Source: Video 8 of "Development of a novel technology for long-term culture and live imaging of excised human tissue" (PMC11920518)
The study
The authors keep pieces of excised human abdominal skin alive by infusing culture medium through microneedles inserted from the epidermal surface. They label the unfixed tissue with fluorescent probes and film cells, fibres and appendages by confocal microscopy.

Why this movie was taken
It is one of several close-up time-lapses of the epidermal–dermal junction, where epidermal cells on the basement membrane face the dermis. No drug or wound treatment is described. Blue: nuclei (NucBlue). Green: autofluorescence of elastin fibres (high intensity) and collagen fibres (low intensity). Red: mitochondria (MitoTracker). The caption lists no membrane dye, so what the green outlines around cells represent is unsure. Single merged panel; scale bar 5 µm. The clock at lower right (h:mm:ss) runs from 0:00:00 to 3:00:00 over 361 frames, so about 30 s per frame. The day of culture is not stated.

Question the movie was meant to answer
Do cells and structures on either side of the epidermal–dermal boundary change shape or position over time in living skin, and if so, where and how?

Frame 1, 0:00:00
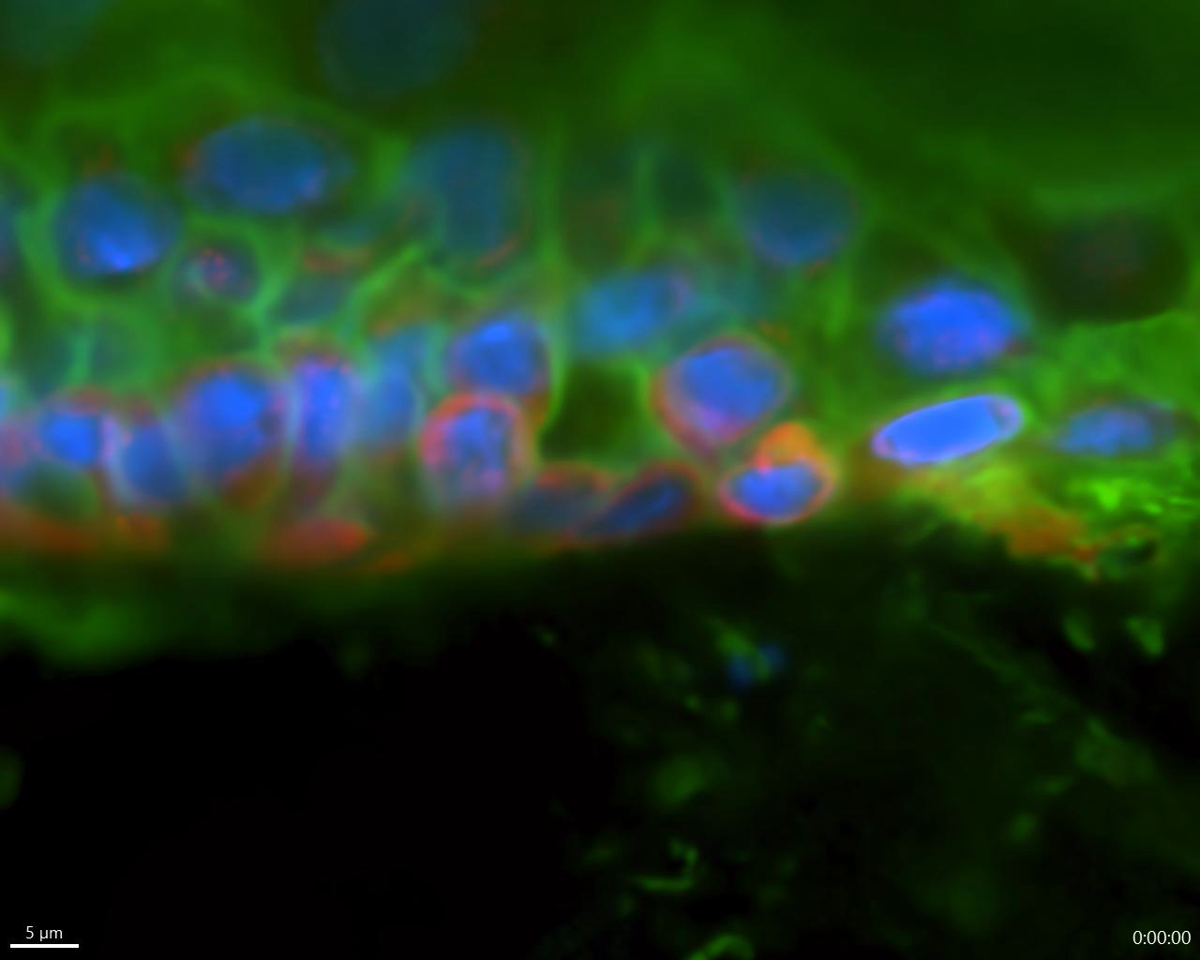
The epidermal-dermal junction is where basal keratinocytes anchor to a basement membrane, normally through hemidesmosomes, above the collagen and elastin of the papillary dermis. In skin generally, these basal cells divide, and some daughters detach, move upward and differentiate, while melanocytes and immune cells share the layer. With no drug or wound applied, the movie tests whether medium-fed tissue still moves or reshapes by itself.

At the start, the epidermis keeps its layered order: closely packed basal nuclei line the boundary, with larger, more widely spaced nuclei above. MitoTracker is strongest around basal nuclei and along the dermal edge. Because its uptake usually depends on mitochondrial membrane potential, this suggests energized basal cells, though uneven dye access could also produce the gradient. The outlines between keratinocytes probably reflect autofluorescence from their cytoplasm or borders, rather than elastin.

One basal cell carries a compact MitoTracker-rich mass against an indented nucleus. Beside it, a smooth, elongated, intensely NucBlue-stained nucleus could mean compact chromatin, a dying cell or a different cell type; one frame cannot decide. The dermis shows only sparse fibres and a small nuclear signal, and its dark zone may be a real gap or weakly fluorescent matrix. Movement cannot be judged yet.

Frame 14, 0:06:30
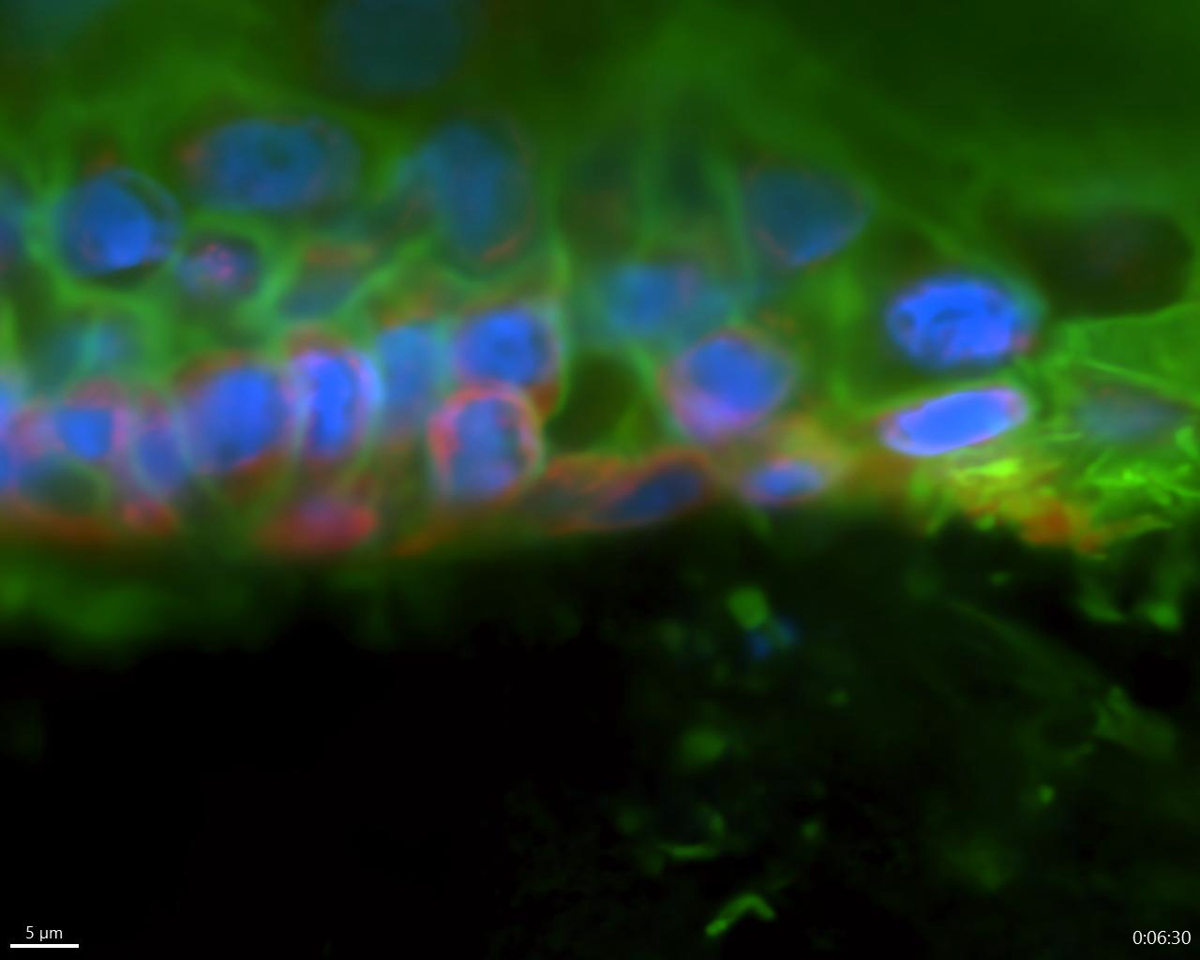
The loose dermis is moving toward the epidermis while the keratinocytes hold together as a sheet. In these 6.5 minutes dermal fibre fragments and the small NucBlue bodies approach the junction by about 1.3–2.7 µm, but epidermal nuclei move the same way by only about 0.5 µm, so the space between the tissues narrows. The dermis is probably settling or recoiling after mounting or after medium infusion; no contracting cell is identified. No keratinocyte divides or leaves the basal layer.

The basal cell with the MitoTracker-rich mass shrinks in profile while the mass fades, and another nucleus at the dermal edge dims. Loss of mitochondrial potential alone would not shrink a nucleus, and apoptotic condensation would usually brighten it. Nearby elastin-like fibres sharpen meanwhile, so part of this motion is probably in depth, carrying these cells out of the optical section.

The elongated, NucBlue-rich nucleus keeps a smooth outline without fragmenting, so rapid nuclear breakdown is not under way, but its identity and viability remain open.

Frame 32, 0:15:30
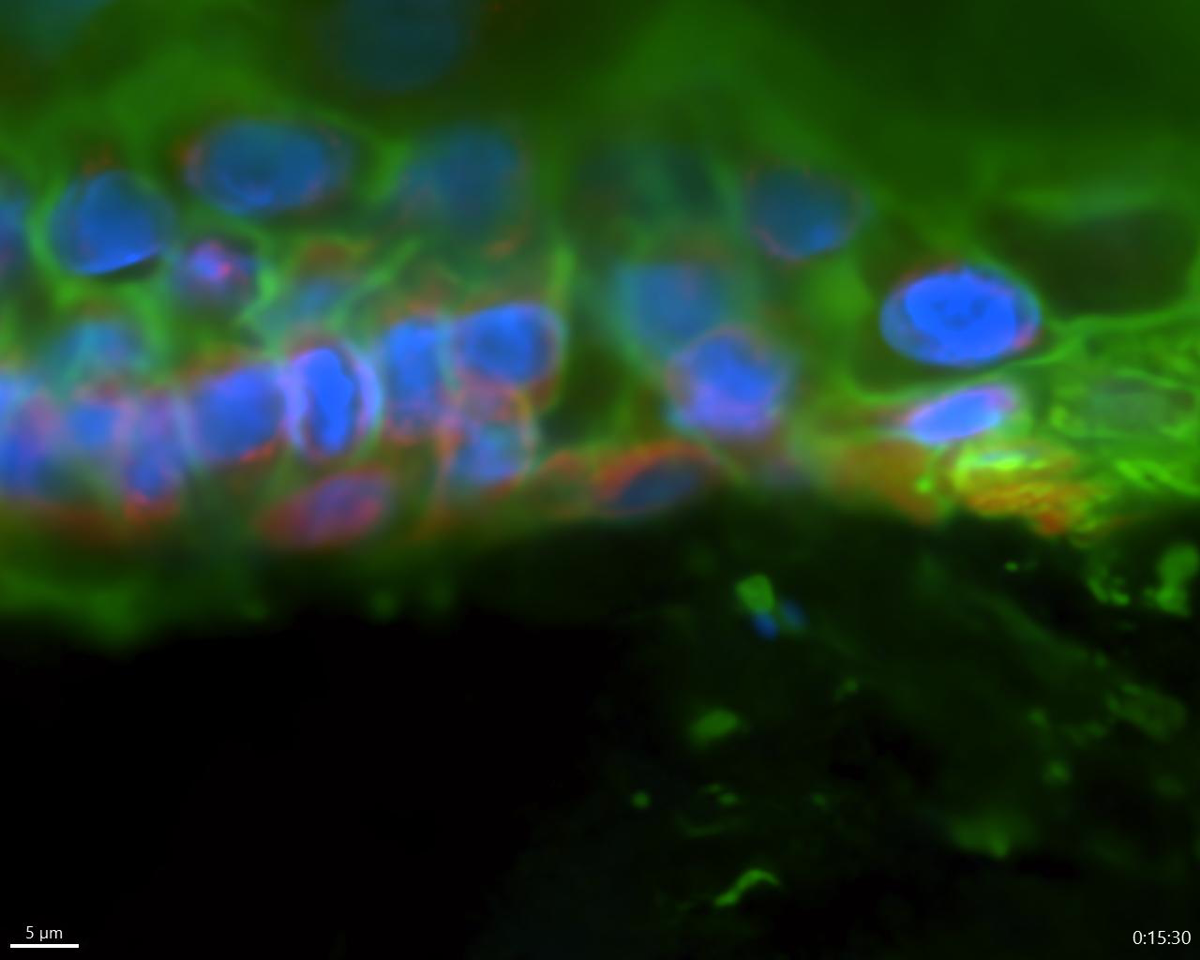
The dermis keeps approaching the epidermis, now more slowly. Dermal fragments move another 1–1.8 µm toward the junction in nine minutes, while epidermal nuclei move 0.4 µm or less, so the two tissues are not travelling together. A decelerating shift that fades toward the firmer epidermis looks like passive relaxation of a loose matrix, although contraction by unseen cells is possible.

Movement in depth accompanies it. The elongated, NucBlue-rich nucleus shortens from about 10.5 to 8.3 µm and loses a third of its area, while the large nucleus just above it gains about a quarter. The small nucleus at the dermal edge fades almost completely, and a MitoTracker-rich cell under the basal row gains a clear nuclear profile. Neighbours changing in opposite directions fit a shared tilt or depth shift better than separate cell responses.

The elongated nucleus does not brighten or break up as it shrinks, which weakens the case for progressive apoptotic condensation.

Beneath it, MitoTracker signal resolves into streaks alongside the elastin-like fibres. These could be thin cell processes with mitochondria or dye bound to matrix. The basal keratinocytes keep their neighbours, and none divides or detaches.

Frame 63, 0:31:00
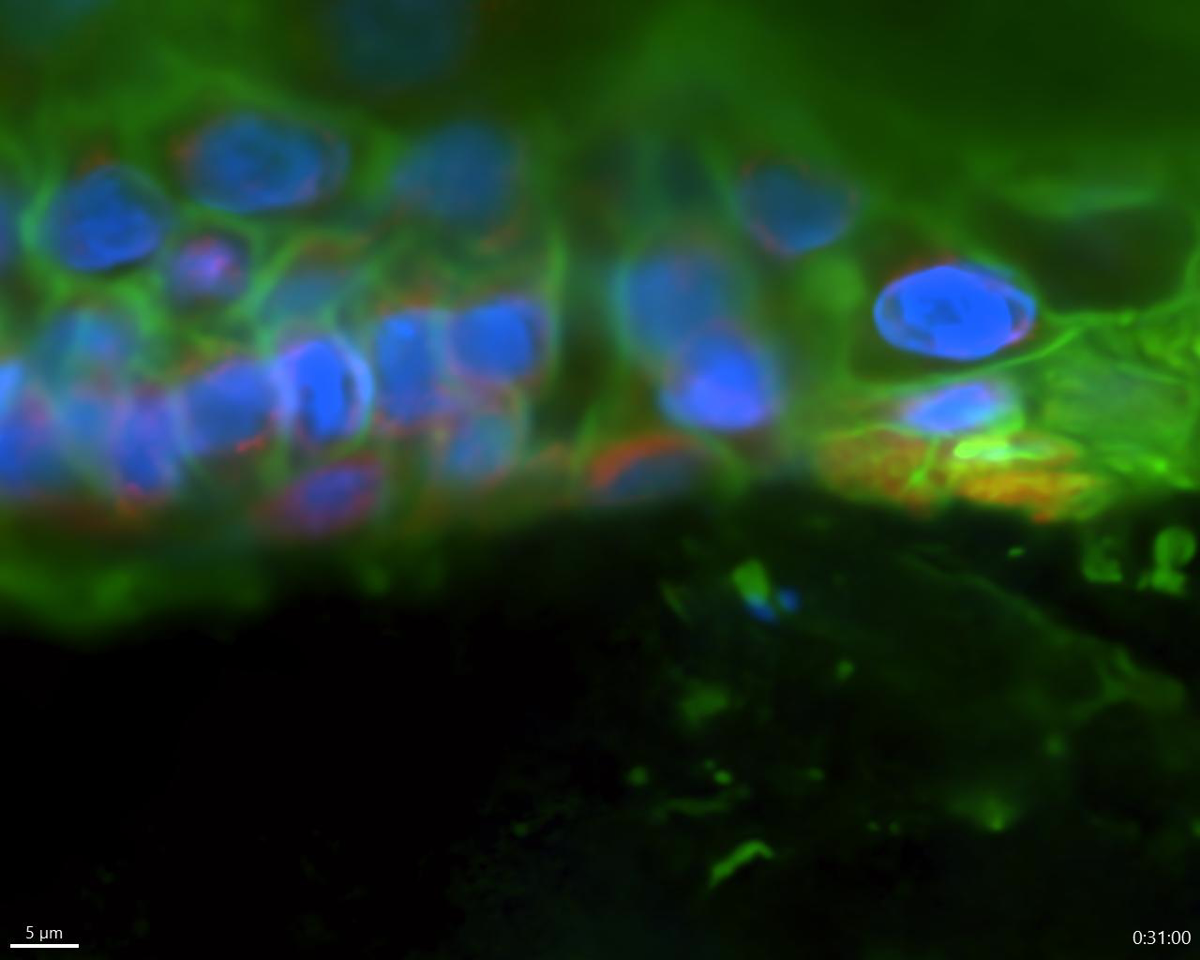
The tissue is still deforming, more slowly than before: dermal fibre fragments move about 1–1.7 µm toward the junction over 15.5 minutes, while the basal row shifts less than 1 µm the same way and the upper nuclei barely move. This gradient suggests the loose dermis is settling, contracting or tilting against a firmer, well-joined epidermis, although no contractile cell is identified.

One basal keratinocyte needs a closer look. Its bar-like chromatin stands upright in the row, separated by clear clefts from a pale rim, a form it has kept since about 0:10. This could be a metaphase plate, but no two chromosome sets separate, so division is not shown. A shrunken or folded nucleus is equally possible. The fine detail of the bar differs from one frame to the next without building into any lasting change, so it should not be read as chromosome movement.

The elongated nucleus stays about 8 µm long, so its earlier shortening has nearly stopped. Beneath it, MitoTracker streaks become broader granular patches around an elastin-like fibre. Clustered mitochondria in a cell there could explain this, but so could changing depth or dye held in matrix.

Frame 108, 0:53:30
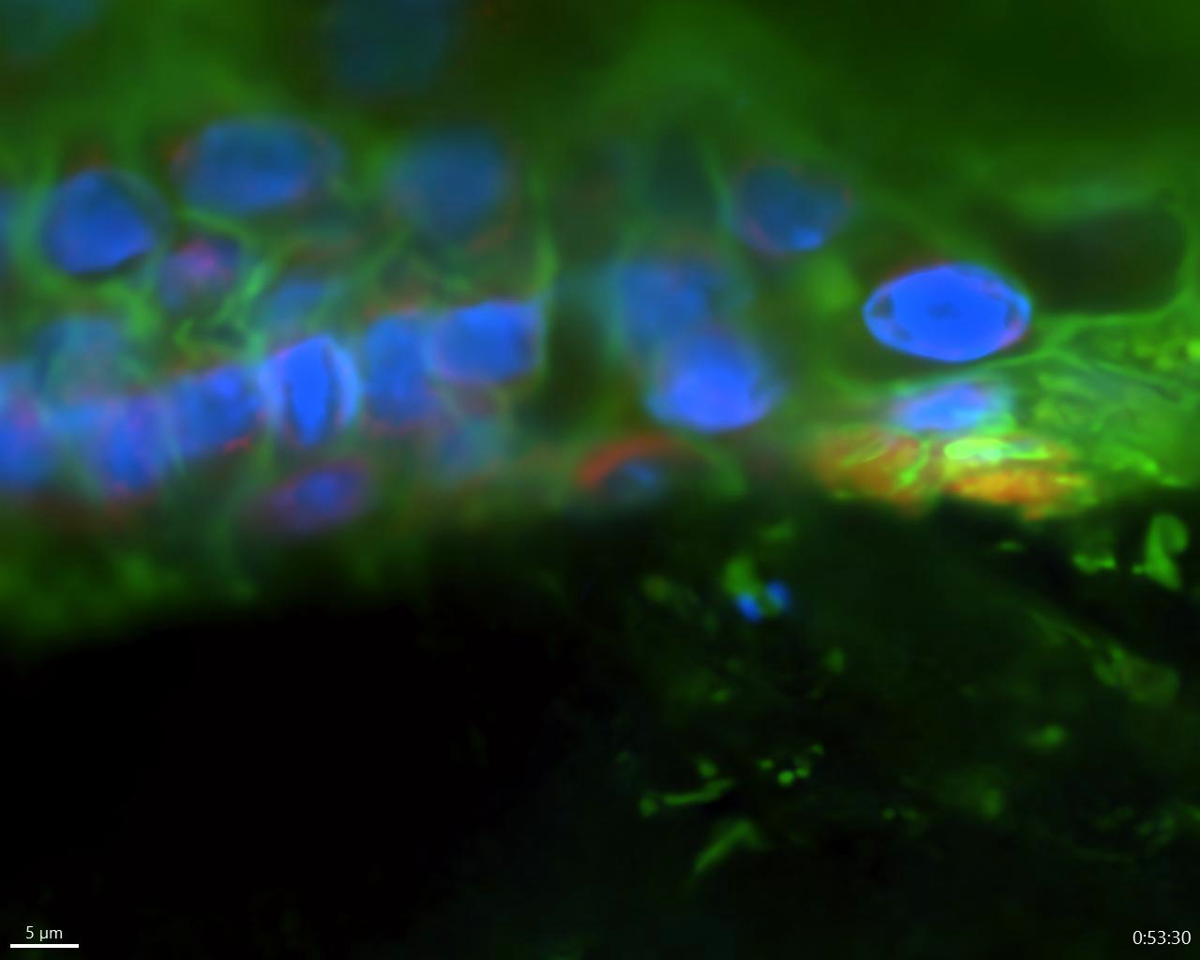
The dermis has almost finished settling: its fragments approach the junction by only about 0.2–0.9 µm in these 22 minutes, after 4–6 µm in the first 31. The junction now drifts sideways as one connected tissue, basal row and nearby dermis together, by about 0.5–1 µm, and the keratinocytes keep their neighbours. The tissue therefore behaves like a soft layer relaxing to rest, with the epidermis as the stiffer partner.

The basal cell with bar-like chromatin does not divide: its bar, clefts and pale rim hold the same average shape throughout. This weakens the case for a normally progressing metaphase, though a slow or arrested mitosis or a folded nucleus remains possible.

In the dermis, two small NucBlue-stained bodies about 2 µm across become brighter and more distinct. They could be lobes of one immune-cell nucleus or remnants of a dead cell; fragmentation itself was not seen.

MitoTracker signal in and beneath the basal row is falling, to about 70% of its starting level, while the patch around the elastin-like fibres brightens slightly. Fading of the dye, depth or lower mitochondrial potential could each lower the basal signal; the movie cannot separate them.

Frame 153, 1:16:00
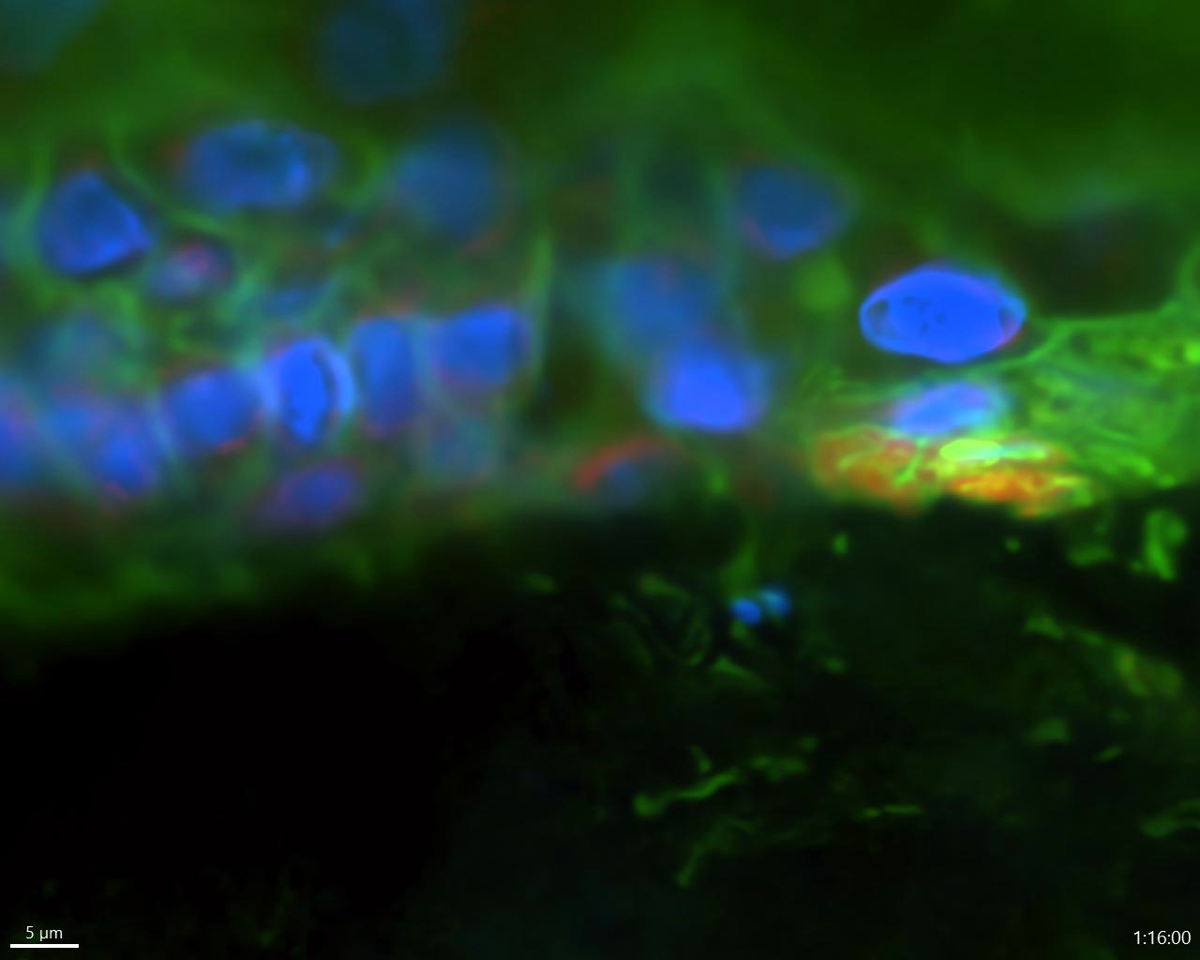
With the settling nearly over, change becomes local: strand-like structures begin to show in the narrow space between the basement membrane and the paired NucBlue bodies. First a looped strand and then, by about 1:15, a column of weak autofluorescence reaches from the junction to the pair, while the stouter autofluorescent lump beside the pair fades. A bright bead also appears close by, and longer segments replace beads deeper down. Existing elastic fibres entering the section explain this most simply. In human papillary dermis, fine elastic fibres form candelabra-like structures that insert at right angles into the basement membrane (PMC11621341), which fits this position, but the strand is not identified here.

Keratinocytes keep their neighbours and drift less than 1 µm. The basal cell with bar-like chromatin has gone about 65 minutes without separating chromosomes. In living mouse epidermis one basal cell stayed in metaphase for nearly an hour (PMC5033459), so a slow metaphase is only becoming unlikely.

The two NucBlue bodies stay paired and move less than about 0.5 µm, which argues against an actively crawling immune cell but still allows a stationary cell or remnants. MitoTracker in the basal row keeps declining slowly.

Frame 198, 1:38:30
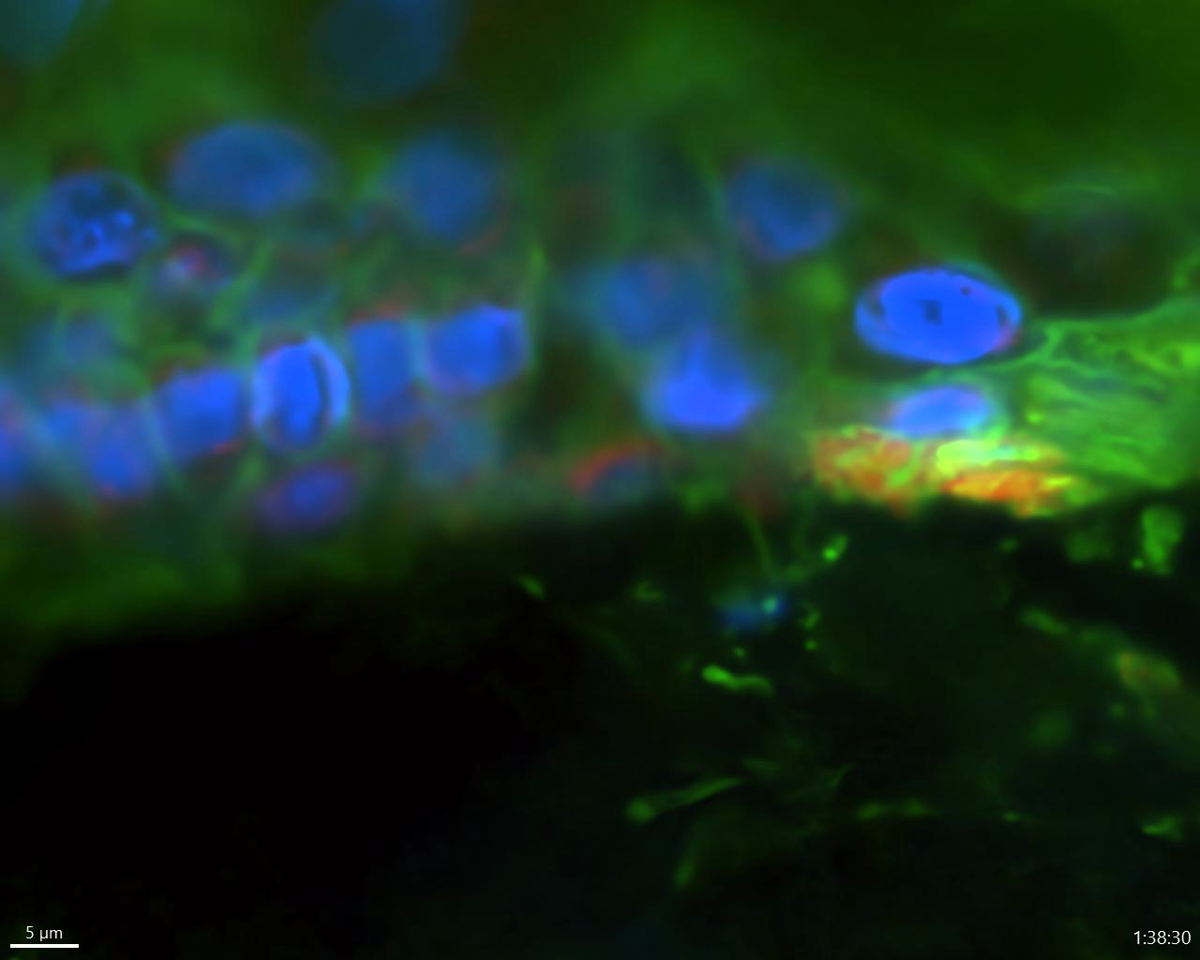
A curved, autofluorescent strand now hangs from the basement membrane and starts to move. At about 1:20 the zone between junction and paired NucBlue bodies rearranges within a few minutes, with no matching jump in the epidermis or the rest of the dermis. The faint column gives way to a clear arc with a second, finer branch beside it. Because the change is local, a tilt of the whole tissue does not explain it; a released, slipping or pulled fibre is likelier. From about 1:25 the arc creeps sideways by roughly 0.8 µm while its branch and a bright hook nearby stay put.

The paired NucBlue bodies merge at about 1:25 into one oval body of 5–6 µm², dimmer and carrying an autofluorescent spot. They may overlap in depth, belong to one folded nucleus, or be remnants losing their form. A wavy fibre below them brightens from about 1:20.

A MitoTracker-rich patch emerges just under the junction beside the arc. It could be a cell or a cell process, but no nucleus is seen in it.

The epidermis holds its order. The basal cell with bar-like chromatin has gone about 90 minutes without separating chromosomes, longer than one metaphase timed in living mouse epidermis (PMC5033459), so a folded nucleus gains ground.

